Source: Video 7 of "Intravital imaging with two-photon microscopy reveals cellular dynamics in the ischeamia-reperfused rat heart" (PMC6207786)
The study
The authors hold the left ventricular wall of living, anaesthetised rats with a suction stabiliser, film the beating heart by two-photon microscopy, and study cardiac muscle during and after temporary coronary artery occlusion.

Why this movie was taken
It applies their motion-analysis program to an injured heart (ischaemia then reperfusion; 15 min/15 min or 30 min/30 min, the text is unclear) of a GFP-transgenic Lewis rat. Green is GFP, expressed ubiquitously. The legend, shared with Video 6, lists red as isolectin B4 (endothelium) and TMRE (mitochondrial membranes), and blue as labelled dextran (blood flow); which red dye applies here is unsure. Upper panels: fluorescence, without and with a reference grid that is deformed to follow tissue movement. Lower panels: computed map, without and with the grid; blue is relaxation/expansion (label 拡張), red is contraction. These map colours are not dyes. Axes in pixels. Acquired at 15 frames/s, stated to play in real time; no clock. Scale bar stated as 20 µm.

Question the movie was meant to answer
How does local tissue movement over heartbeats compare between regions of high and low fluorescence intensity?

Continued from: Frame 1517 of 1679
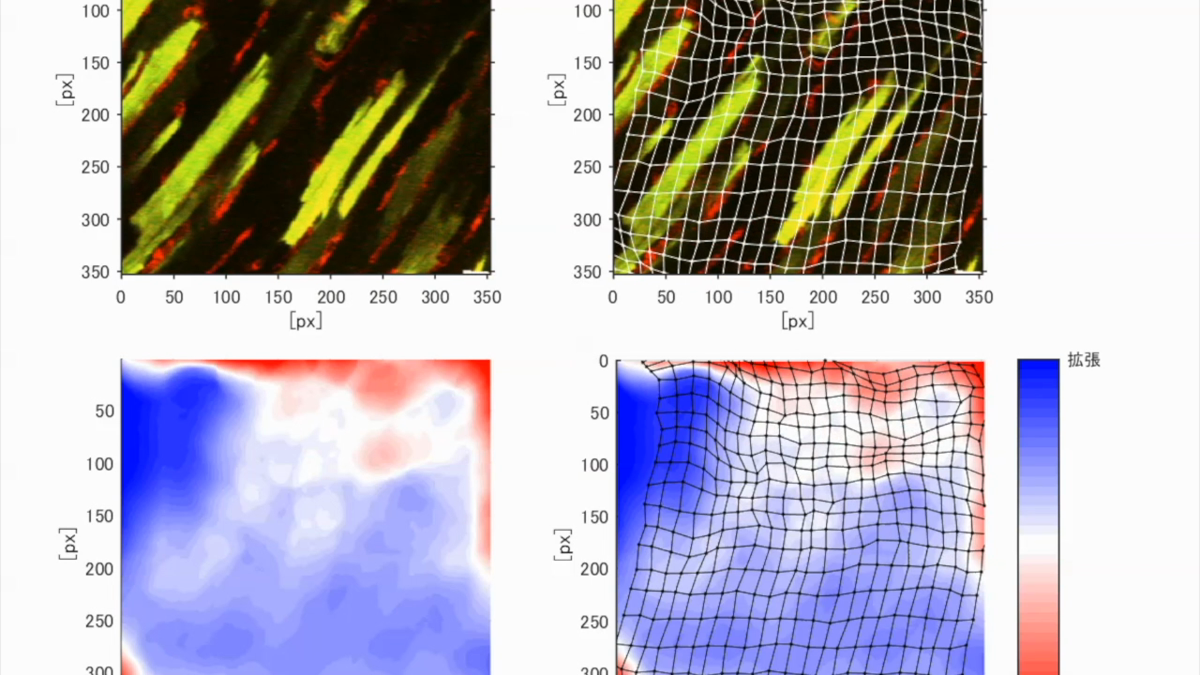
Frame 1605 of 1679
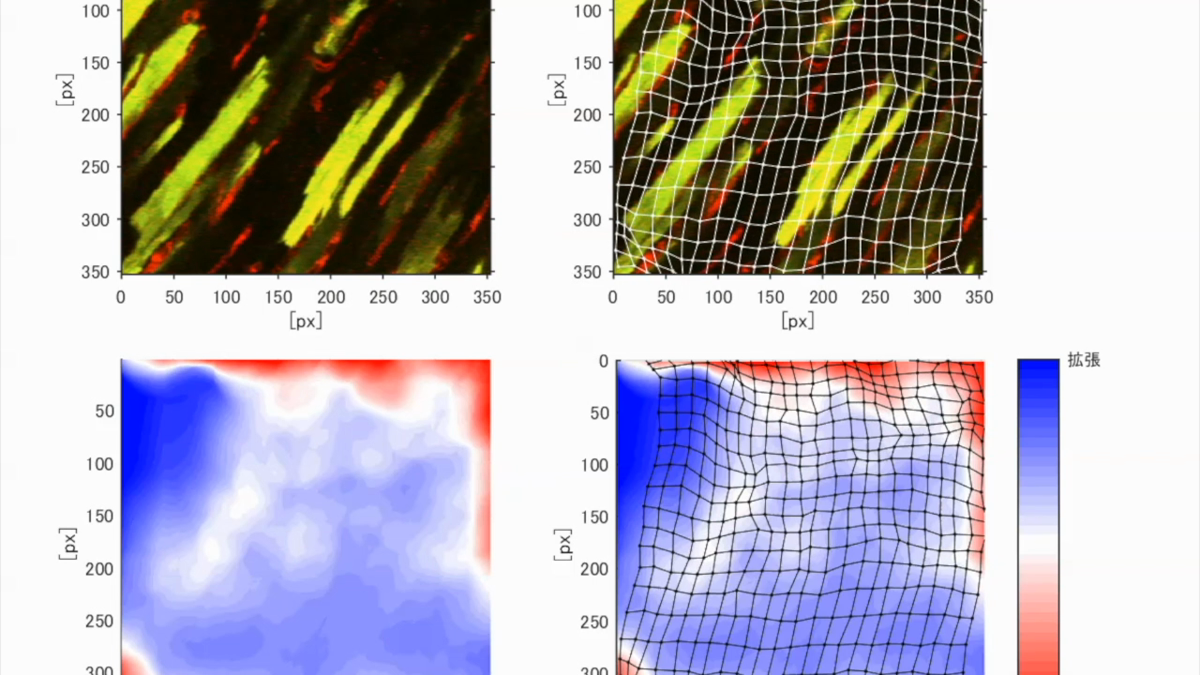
The injured muscle springs back by the next image, then is stretched again fifteen images, about one second and four beats, after the last time. The central GFP-bright myocyte is again nearly 70% longer, with its lower end back at almost the same point and GFP retained, so there is still no cumulative slippage or new leakage. Between the stretches one beat expands the upper and middle tissue, one only the upper tissue and one shifts the field, while the large myocytes barely change length. Weak upper compression comes and goes between them beneath a border strip of expansion, probably an edge effect.

The scale bar was in view during the last stretch but is absent from this near-identical one. A particular alignment shift is therefore not needed to produce it, and beat timing against the scan explains it better.

The upper tissue now expands more than before. A near-neutral strip runs along the fibres near the left large bright myocyte, which itself clearly lengthens. The grid bends there, so poor tracking is likelier than stiffer muscle. Elsewhere bright cells, faint cells and gaps share the expansion, so GFP still does not predict strain.

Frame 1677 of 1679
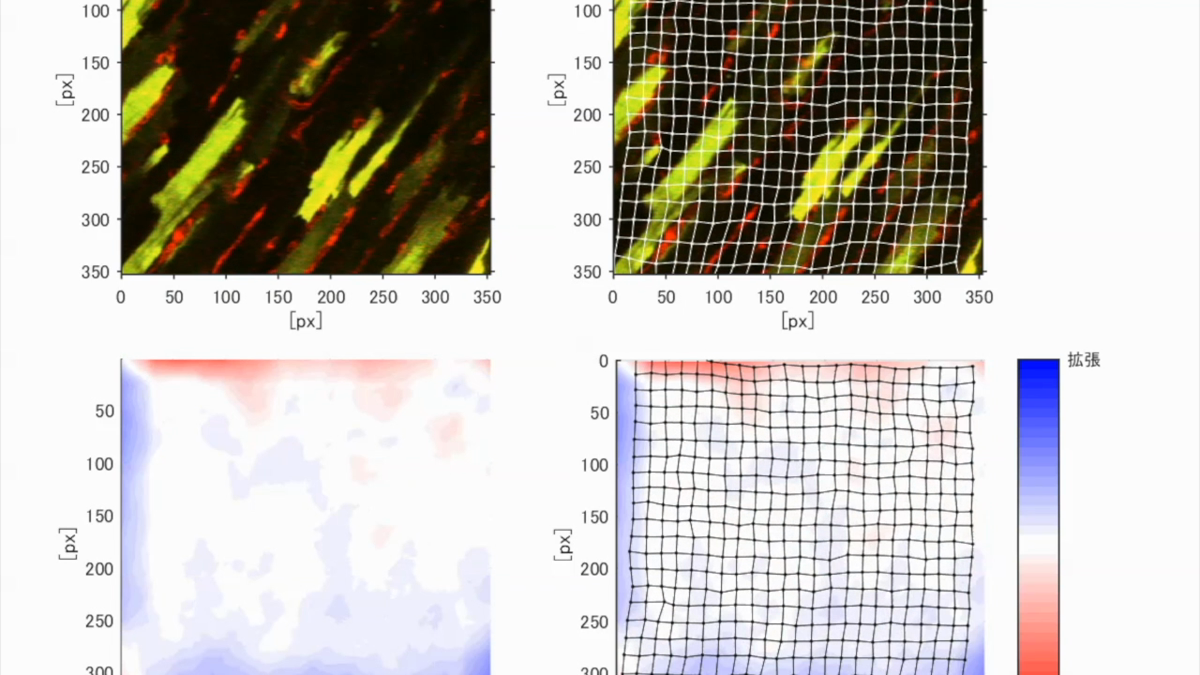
The injured muscle recoils from its last large stretch by the next image and finishes near its reference shape. One beat later the upper and middle tissue expands, and a beat after that only the upper tissue, weakly, with the scale bar in view both times. Each expansion ends along a line cutting across the fibres while the large GFP-bright myocytes below keep their length, as expected of beats caught partway through a scan. The familiar weak, shifting upper compression ends the movie, now with faint expansion below.

Across the movie, the central bright myocyte returned to its usual length after every apparent stretch with its GFP retained, so there is no visible contracture, junction slippage or new leakage. Strain followed position and beat timing, not GFP level. Because the heartbeat jumps the tissue by tens of micrometres while it is being scanned, most of the mapped strain is not cell deformation. Tight coupling through collagen and intercalated discs could also hide weak myocytes pulled by stronger neighbours. Without calcium signals, resolved sarcomeres or a pre-ischaemia recording here, I cannot tell active contraction from passive movement, or show how injury changed either.

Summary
Cardiomyocytes run in parallel with capillaries, coupled end to end by junctions and tethered by collagen. Calcium-driven shortening and ATP-dependent relaxation normally deform them each beat. The movie shows about 274 recorded images, each held for about six movie frames, so it covers roughly 18 s of muscle at 15 images a second. In the unaligned recording of the same field (Video 6), the heart beats every 3.75 images, about 240 a minute, and each beat jumps the tissue about 60 µm, mostly along the fibres, then lets it return over about one scan. The aligned view turns that jump into a four-beat cycle: a large lower or near-whole-field stretch, then upper and middle expansion, upper-only expansion, and a shift without stretch. Large stretches occur eighteen times (frames 61, 148, 244, 337, 430, 496 and on to 1606), nearly always fifteen images or about one second apart, each lasting one image. The spacing slips once, from frame 430 to 496, while the beat stays regular. The central GFP-bright myocyte looks 26–69% longer, up to almost 90% larger in area and no narrower, then returns to its usual length of about 100 µm. Rat sarcomeres change by only about a fifth between systole and diastole (PMC13057215), so this is mainly motion during the scan. GFP is retained, with no visible contracture or junction slippage.

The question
The movie answers this partly. GFP-bright and faint regions gave nearly equal mapped strain in the large stretches. Dark tissue read about a fifth lower overall, but the gap fell to a few per cent once position in the field was allowed for; a planted 20% difference would have been clear. Position alone accounted for about 84% of the strain pattern. At frame 1241 expansion crosses bright myocytes, faint cells and dark gaps; at frame 809 weak upper compression also ignores cell outlines. Position and beat timing therefore predict strain, not brightness. However, the map mostly records when the beat met the scan, and dark tissue offers little texture to track, so smoothing could hide real differences. Without sarcomeres, beat gating or a pre-ischaemia recording, equal active contraction cannot be inferred.

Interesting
1. GFP differs sharply between neighbouring myocytes despite a ubiquitous transgene, and the main bright cells persist. The authors' normal hearts also show uneven GFP (Videos 1 and 2), so uneven expression is likelier than leakage as the main cause, though leakage from some cells remains possible. Image the same cells before ischaemia, add a membrane-impermeant dye, then immunostain GFP.

2. Four beats fill almost exactly fifteen scans, so the heart acts as its own stroboscope: each beat starts about a quarter of a field earlier in the scan. Re-sorting scan lines by beat phase could recover one beat's true motion. The timing is well supported; whether breathing adds to it is not known. In stabilised mouse hearts the beat moved tissue about 32 µm in the image plane and breathing mainly out of plane (PMC6079295). Record ECG and airway pressure with line-by-line sorting.

3. Isolectin-like capillary tracks lengthen and appear straighter alongside stretched myocytes (frame 1241 versus frame 1). Muscle length might alter capillary shape and flow after ischaemia, but confidence is very low because scan motion produces the same look. Track labelled plasma and red-cell speed against sarcomere length, with beat-gated volume imaging.

